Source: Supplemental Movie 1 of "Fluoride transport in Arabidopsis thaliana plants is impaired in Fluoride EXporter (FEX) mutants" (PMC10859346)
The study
The authors use positron emission tomography (PET) to follow radioactive [18F]fluoride in flowering wild-type and fex (frameshift mutant) plants, to test how this transporter protects a multicellular plant from fluoride.

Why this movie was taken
It compares both genotypes in one scan, fex on the left and wild type (WT) on the right. By the caption, cut floral stems received [18F]fluoride (methods: 10 min, then fluoride-free buffer); the main text near Fig. 1 describes root application, so this is slightly unclear. The stem ends and tracer tube lie below the field of view. Colour shows decay-corrected activity concentration, from black (0) through red to pale yellow (5.044E4 Bq/ml). View: coronal, slice 65/128; voxels about 0.8 mm. There are 31 time frames: 90 s each at first, then 300 s, then 600 s, over about 3 h. The movie loops and the file opens mid-sequence (frame 8/31), so use the printed clock, where 12:10:30 AM means 10.5 min.

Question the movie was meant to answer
Where does [18F]fluoride go over time in each plant, and does this differ between fex and WT?

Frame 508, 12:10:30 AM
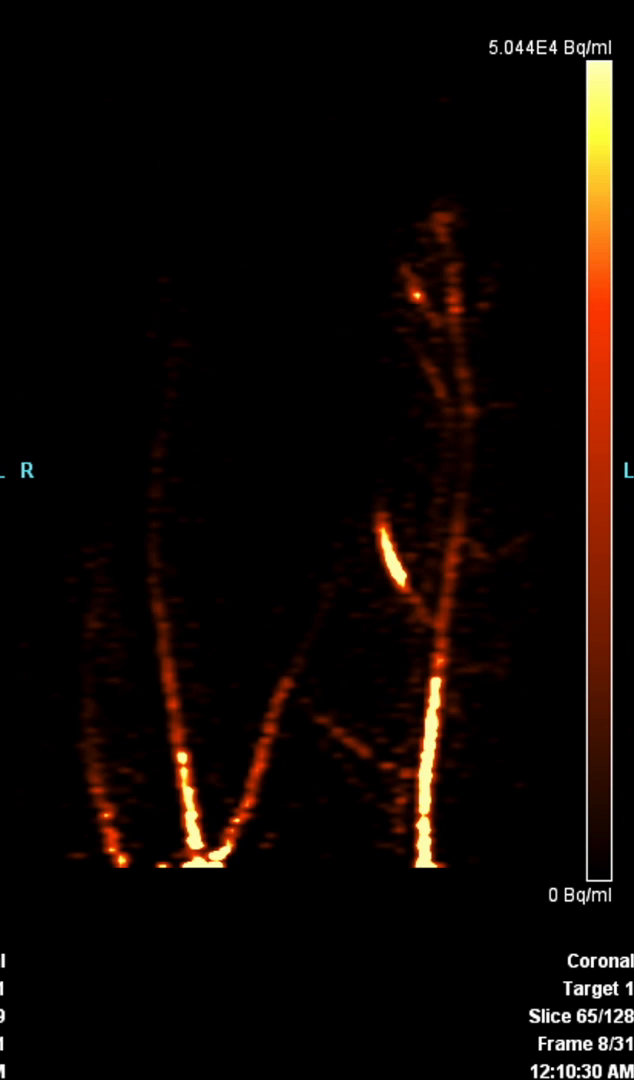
These are two flowering Arabidopsis plants, *fex* on the left and wild type on the right, each moving water from the stem base through xylem to branches, leaves and flowers, pulled mainly by transpiration. Fluoride dissolved in that stream should travel with it. In the mildly acidic cell-wall space, a small fraction becomes HF, which can cross membranes and release F⁻ in the more neutral cytosol, trapping it there. FEX, known from other work to export fluoride, should return it to the wall space. The scan asks whether losing FEX changes how far fluoride travels and where it stays. PET maps the tracer but cannot separate xylem sap from cell contents.

At 10.5 min, both shoots are already carrying fluoride upward. The wild type has delivered some to its branched tip, while its lower stem and one side-branch segment are at or above the scale maximum. In *fex*, activity is concentrated near the base of several stems and fades upward, with only traces higher up. This could reflect greater cellular retention without FEX, but slower transpiration, different stem architecture or uneven uptake would look similar. The abrupt edges of strong signal may partly mark stems leaving this thin slice.

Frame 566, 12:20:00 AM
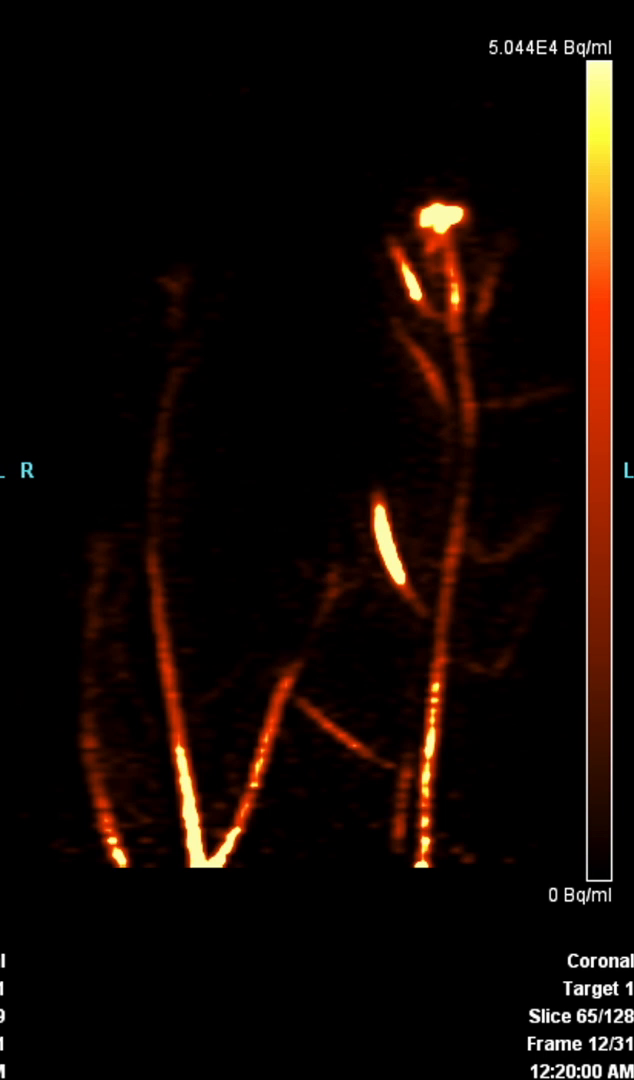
The wild-type plant is moving fluoride out of its lower stem and loading it into the shoot tip. Activity in the terminal flower cluster climbs from faint at 10.5 min to moderate at 13.5 min and saturates the scale by 20 min, while the lower stem falls from solidly saturated to patchy. This fits a pulse carried upward in xylem and chased by fluoride-free sap. Water evaporating at the tip would leave fluoride behind, though PET cannot say whether it sits in walls or cells.

The *fex* shoot is still filling while the wild-type stem clears: its visible activity rises by about half, as the leaning branch and the middle of the tallest stem brighten and a faint signal reaches the tallest stem's tip. Its bright bases therefore do not yet show trapping, because supply is still arriving and saturation could hide a partial washout. Slow sap or repeated uptake and release by stem cells would both deliver fluoride late. The abrupt edges of strong signal in both lower stems stay at nearly the same height, so they are not advancing tracer fronts. Longer counting also sharpens the faint side branches.

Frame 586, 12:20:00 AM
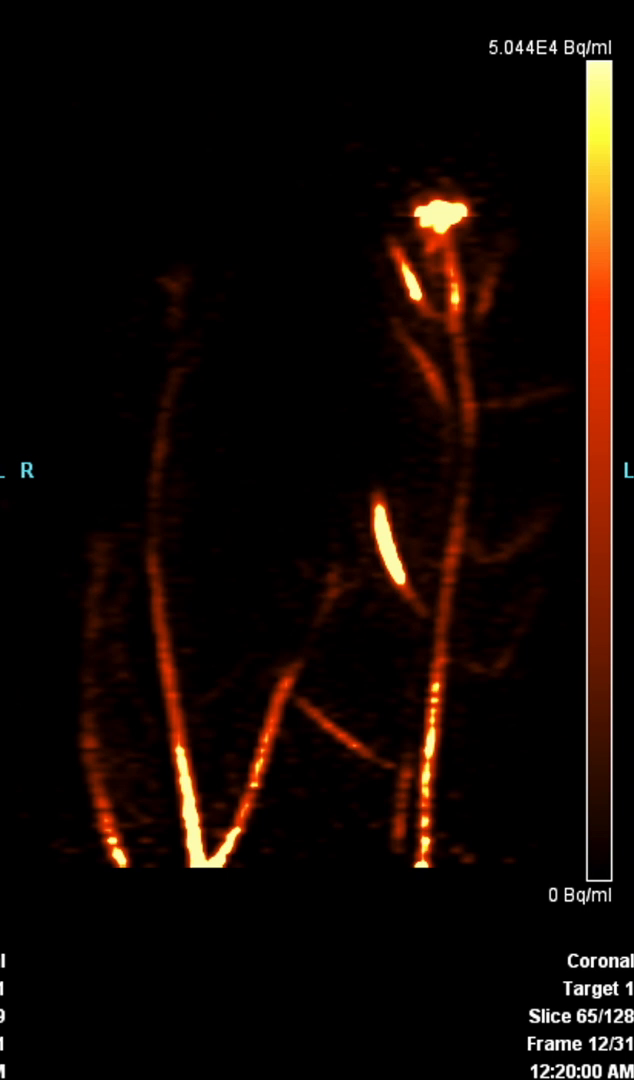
No new distribution can be read for most of either plant, because the scan is still on the same 20 min time point: the *fex* stems, the wild-type stem and its side branches all keep the same activity.

The one difference is at the top of the wild-type flower cluster, which looks wider above a sharp horizontal cut. This is probably a later time point partly drawn over this one, so the cut is not an anatomical boundary. If so, it hints that the wild-type tip is still gaining fluoride after 20 min. More of its edge would then pass the scale maximum and blur outward, without the flowers themselves growing. The *fex* tips lie below the cut, so this image cannot show whether they are gaining too.

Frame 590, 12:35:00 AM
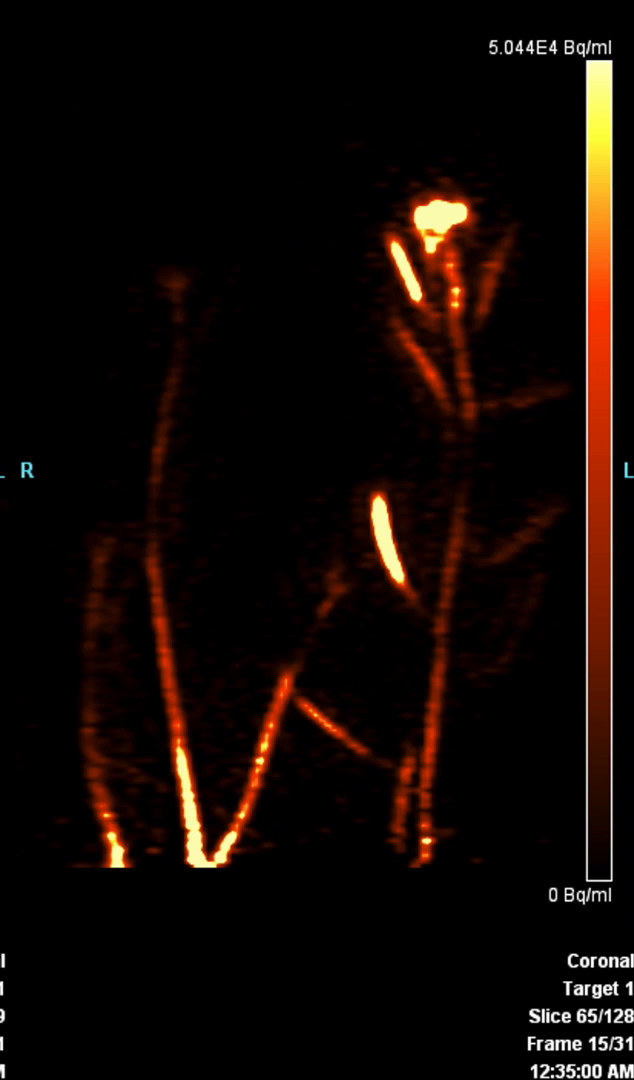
The wild-type plant keeps clearing fluoride from its lower stem and holding it at its tips. Between 20 and 35 min the stem falls from patchy saturation to moderate activity almost to its base. The values are decay-corrected, so this is real removal, probably by fluoride-free sap. The terminal flower cluster stays saturated and its saturated area grows by about three quarters, while a nearby side branch saturates along more of its length. The wider cluster confirms the suspected overlap in the 20 min image. A dim gap midway up the main stem was already present at 20 min, so it is probably a stretch lying partly outside the slice and not a local clearance.

The *fex* shoot barely changes: the middle of its tallest stem and the leaning branch hold steady, and the faint tip gains only slightly. A thin organ between the wild-type stem base and the leaning branch behaves differently, dimming near the wild type and brightening toward *fex*. That outward shift matches the wild-type side organs, so it probably belongs to the wild type and merely crosses *fex*. Retention or slow sap could hold *fex* steady, and saturation still hides any loss at its bases.

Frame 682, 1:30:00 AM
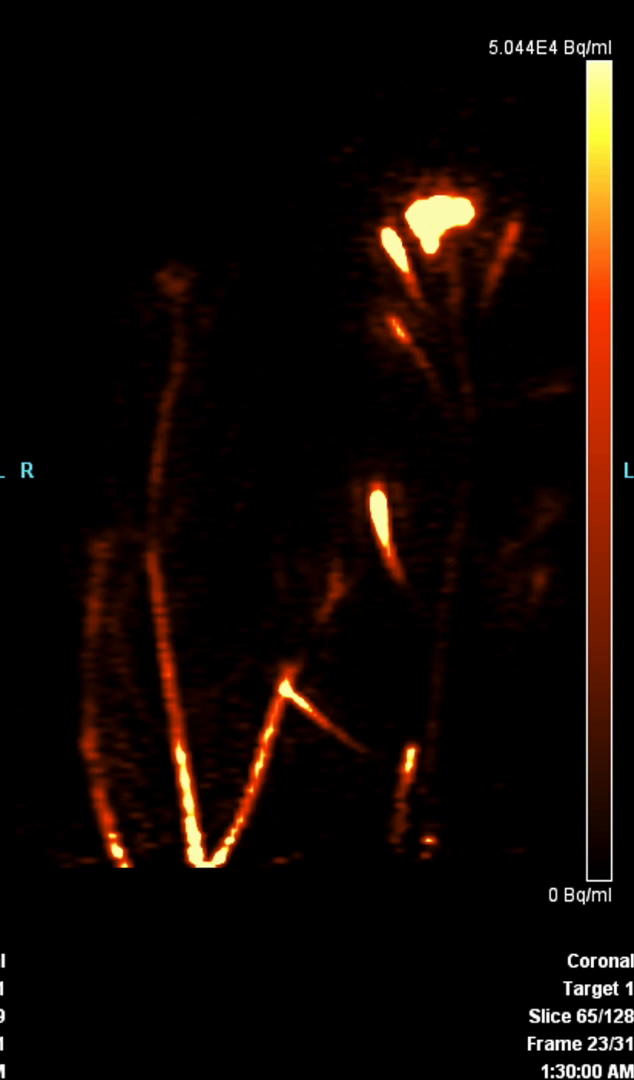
The wild-type plant nearly finishes moving fluoride out of its main stem and concentrates it at the ends of its transport paths. Between 35 and 90 min the stem fades gradually almost to background, while the saturated area of the flower cluster widens. Several side organs also redistribute fluoride: activity clears from their bases first and persists or rises toward their far ends. This is what a transpiration stream would do, carrying fluoride outward and leaving it where water evaporates; in tea leaves, fluoride likewise sits mainly near the leaf margin (PMC13108599).

The *fex* shoot still holds much of its fluoride low in its stems. The tallest stem's saturated zone keeps its height and thins slightly, a hint of slow, reversible retention, while the outer leaning branch brightens and the tip gains a little. The spot where the leaning branch meets the thin organ crossing from the wild type rises to saturation, just as that organ drains from its wild-type end. The spot is therefore probably fluoride collecting at a wild-type organ's tip, although uptake by a *fex* node could add to it. Slow sap flow alone could still explain much of the contrast.

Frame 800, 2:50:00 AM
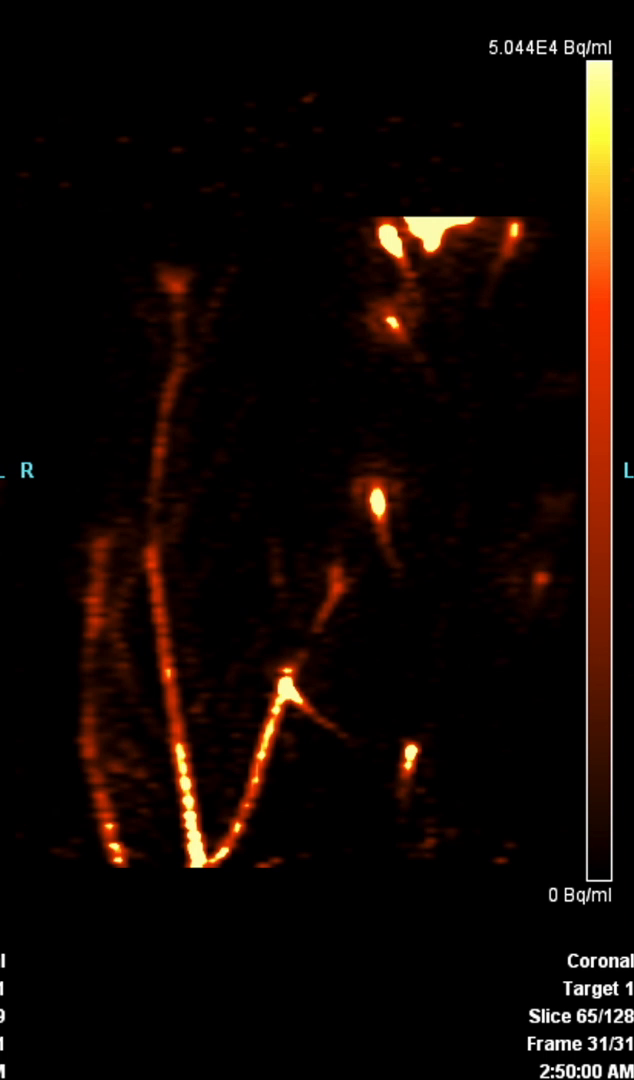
The wild-type plant finishes clearing its transport route, and fluoride settles at its endpoints. The main stem fades to background, and several side organs clear progressively from their bases until activity remains as compact, mostly saturated spots at their far ends. No return flow down the stem is visible, so if phloem re-exports any fluoride, it is too little to see here. The flower cluster stays saturated, so further gain there could be hidden; its flat top is the looping movie redrawing, not loss of tissue or tracer.

The *fex* shoot still holds saturated activity low in its tallest stem after nearly three hours. Slow upward movement continues: that stem's tip gains roughly three quarters on its 90 min level, and the leaning branch's upper shoot gains too. The saturated spot on the leaning branch grows as the crossing organ drains toward it. The same drain-and-collect pattern marks every clear wild-type side organ, so the spot is weak evidence for retention by a *fex* node.

This contrast fits FEX keeping fluoride mobile by exporting it from stem cells, but with one plant per genotype, slower transpiration in *fex* remains possible.

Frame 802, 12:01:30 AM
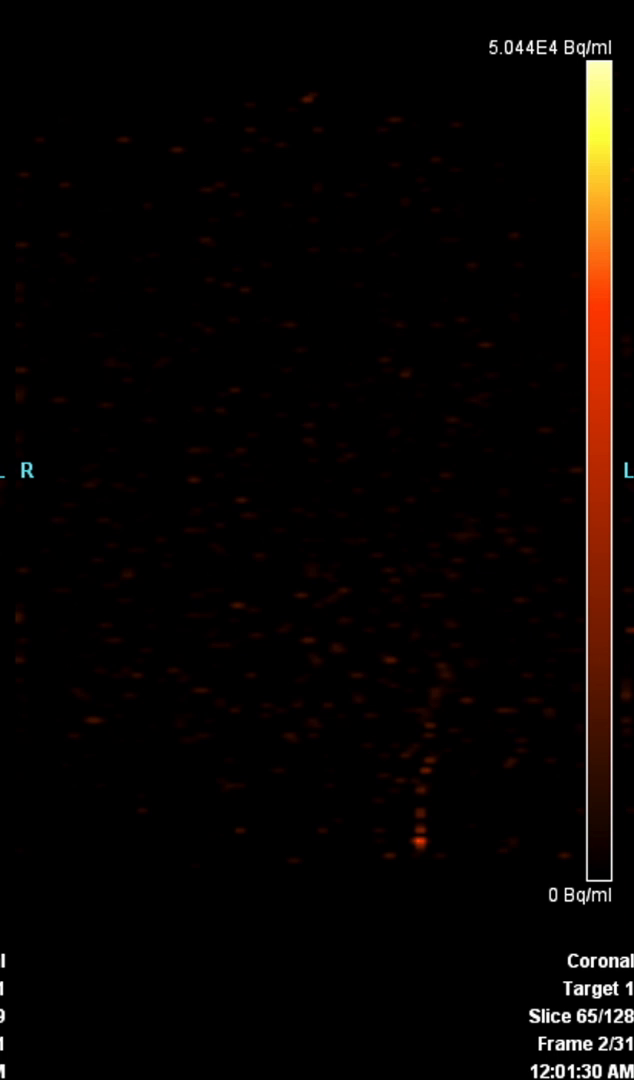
The movie has looped back to the start of the scan, so the disappearance of fluoride from both shoots is not clearance. In this 90 s window, which begins at 1.5 min, the wild type is only starting to carry fluoride up its stem. A broken thread of activity rises from its stem base about a quarter of the way up the field. It fades upward, as expected for the dilute leading edge of a pulse carried in moving xylem sap. The scattered specks elsewhere are counting noise.

No *fex* stem yet stands out from that noise, so the genotypes already differ in arrival time. This strengthens the alternative of slower sap flow or weaker early uptake in *fex*, since the contrast precedes the long retention seen later. Still, *fex* cells below the field could be absorbing the first fluoride and delaying it, and the stem lengths or exposure starts may differ.

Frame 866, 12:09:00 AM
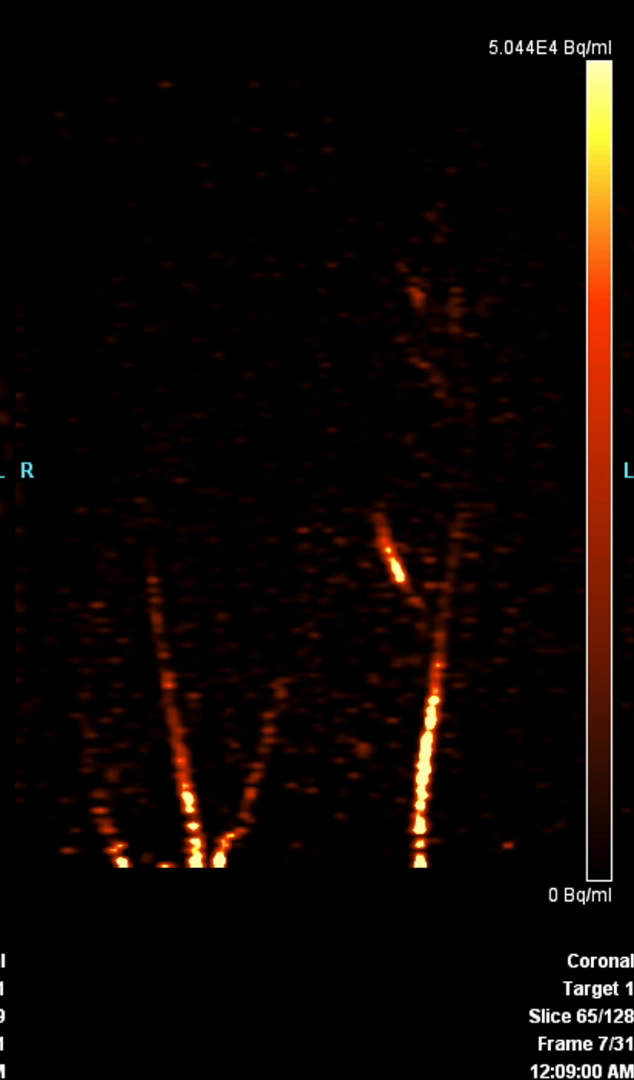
Both plants are now loading fluoride, but the wild type carries it up faster. Its tracer fills the lower stem by 4.5 min, appears in the upper shoot just below the flowers by about 6 min, and leaves the first faint trace in the flower cluster by 7.5 min. By 9 min the lower stem has saturated and a side branch has brightened. This rise from the base fits a pulse still being supplied to moving xylem sap.

*fex* shows its first faint stem trace only at about 4.5 min. Three stems then fill from the base by 7.5 min, and at 9 min the tallest carries a smooth upward fade that ends well below its tip. Its detectable front climbs perhaps half as fast as the wild type's, so a late start alone does not explain the lag. A weaker inflow would also lower a front judged by detectability.

Slow transpiration would slow it too. So would repeated uptake and release by stem cells, which would hold fluoride back as a column does, even with normal sap flow. A water tracer could separate these. The wild-type stem's abrupt edge has moved little since about 6 min, supporting a slice effect.

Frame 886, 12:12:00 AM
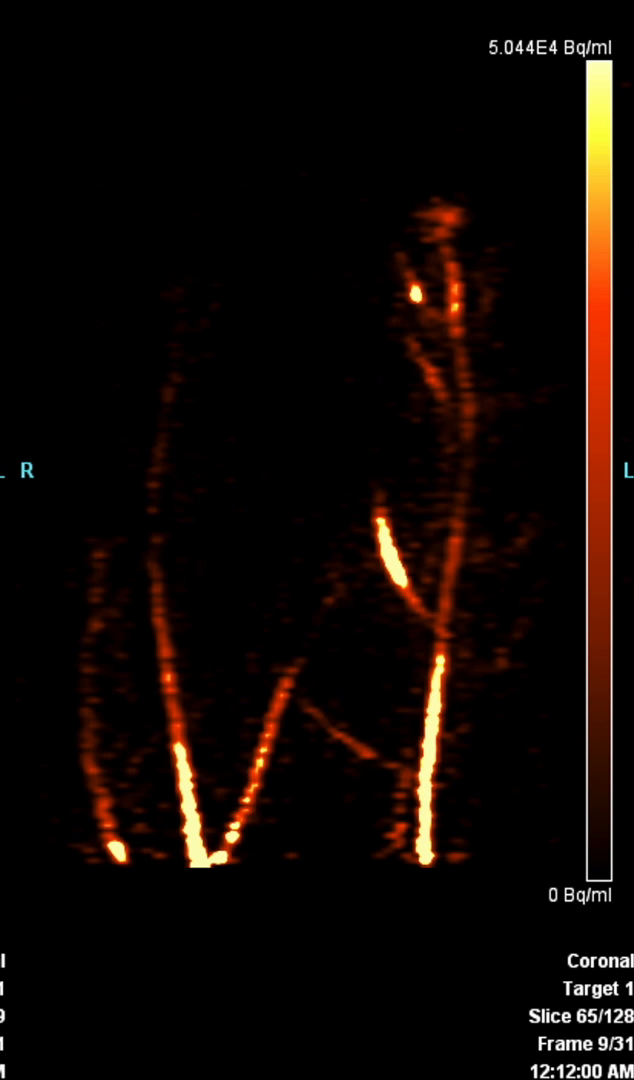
Both plants now carry fluoride much farther up, and the supply has probably just switched from tracer to fluoride-free buffer. The background specks drop sharply by 12 min although both frames last 90 s. Removing the tracer source below the field near 10 min would do this by reducing stray counts. No washout shows yet in either saturated stem base.

The wild type now has a continuous route to its flower cluster, whose top brightens as one nearby side organ saturates and the lower side branch fills. The *fex* stems load more strongly at their bases, and the tallest stem's fading trace reaches well into its upper part. A thin organ also appears between the wild-type stem base and the leaning *fex* branch; it is brightest nearer the wild type, so it is probably a wild-type organ filling outward. The wild-type stem base has stepped slightly sideways, so handling at the switch may have changed how much of each stem lies in the slice.

Lower noise could also reveal dilute tracer that was hidden at 9 min, so some of the new reach in *fex* may not be new movement. The *fex* lag remains, but whether slower flow or cellular uptake causes it is still uncertain.

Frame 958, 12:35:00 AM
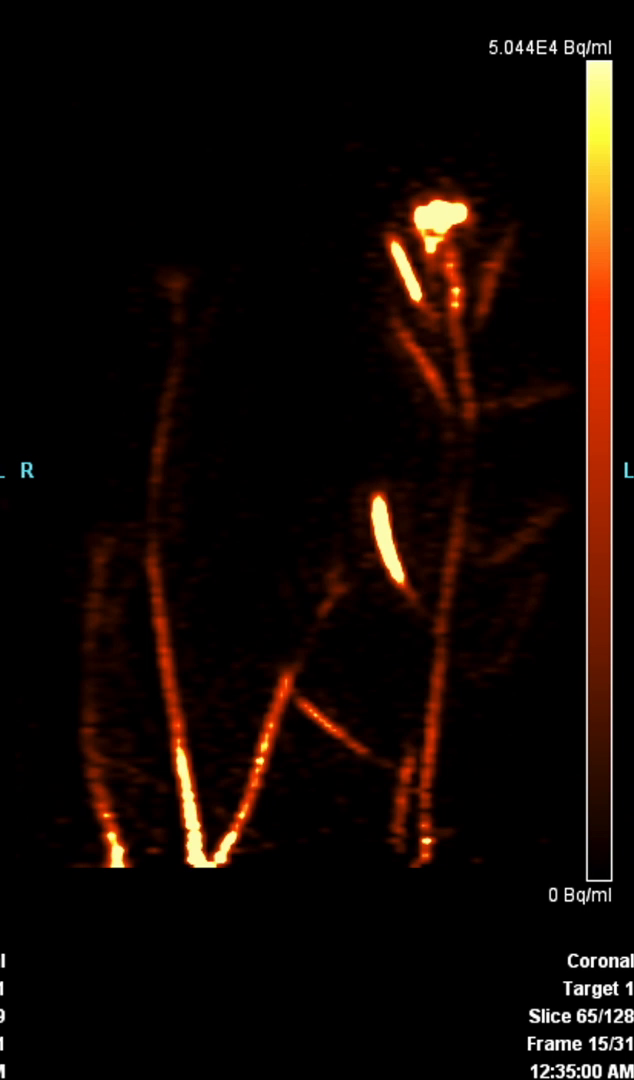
The wild-type plant passes its main fluoride pulse from stem to flowers, and the timing ties the two together. Its lower stem is still mostly saturated at 13.5 min and patchy by 20 min, the same interval in which the flower cluster jumps from moderate to saturated. The stem then keeps losing fluoride steadily to 35 min, dimming along its whole length with a small saturated remnant at its base. A clean chase of fluoride-free sap should clear from the base upward, so this uniform, gradual loss suggests that wild-type tissue also holds fluoride briefly and releases it, though longer frames could blur a fast edge. In *Brassica* stems, [18F]fluoride also washes out after a pulse while a fraction is trapped, probably in the cell walls (PMC4359769). In two side organs, saturation extends toward the far end, as transpiration would drive it.

The *fex* stems show no comparable clearance: the tallest stem's saturated zone keeps its upper limit and its tip gains, while the outer stretch of the leaning branch brightens a little. The genotypes may therefore differ in how long stem tissue retains fluoride rather than in whether it does, with slower sap flow in *fex* still possible.

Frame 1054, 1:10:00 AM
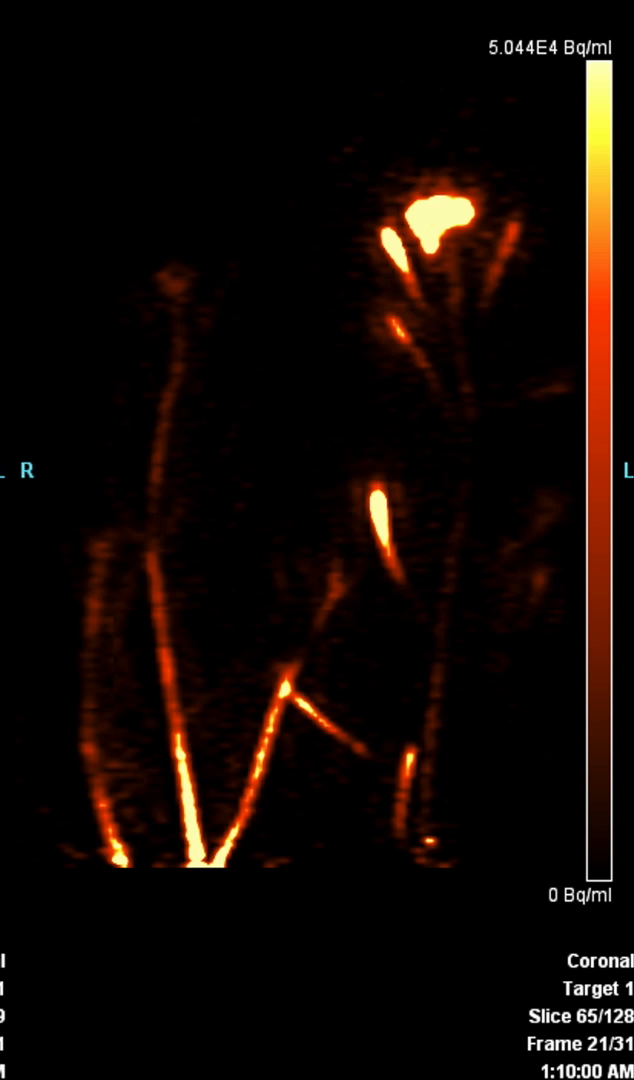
The wild-type stem is now releasing the fluoride its tissue held, and sap carries it outward. Between 35 and 70 min the stem dims gradually along its length, halving roughly every 20 min, while the saturated area of the flower cluster widens and the brightest stretch just below the flowers drains too. Side organs behave differently: activity withdraws from their bases and sharpens toward their far ends, beginning at about 45 min in the organ beside the flowers. A clearing edge is therefore visible where it moves slowly, so the stem's uniform fading suggests slow release into faster sap. In the side organs, slow flow or repeated uptake and release probably delays the pulse.

The thin organ crossing to *fex* joins this pattern: its bright stretch moves away from the wild type, and the spot where it meets the leaning branch saturates near 45 min. That spot is more likely the organ's collecting tip than a *fex* node.

In *fex*, the outer leaning branch and the shoot above it brighten and the tallest tip gains slightly, so some sap is still moving fluoride. The tallest stem's saturated zone hardly changes. That could reflect weaker release without FEX or simply less flow.

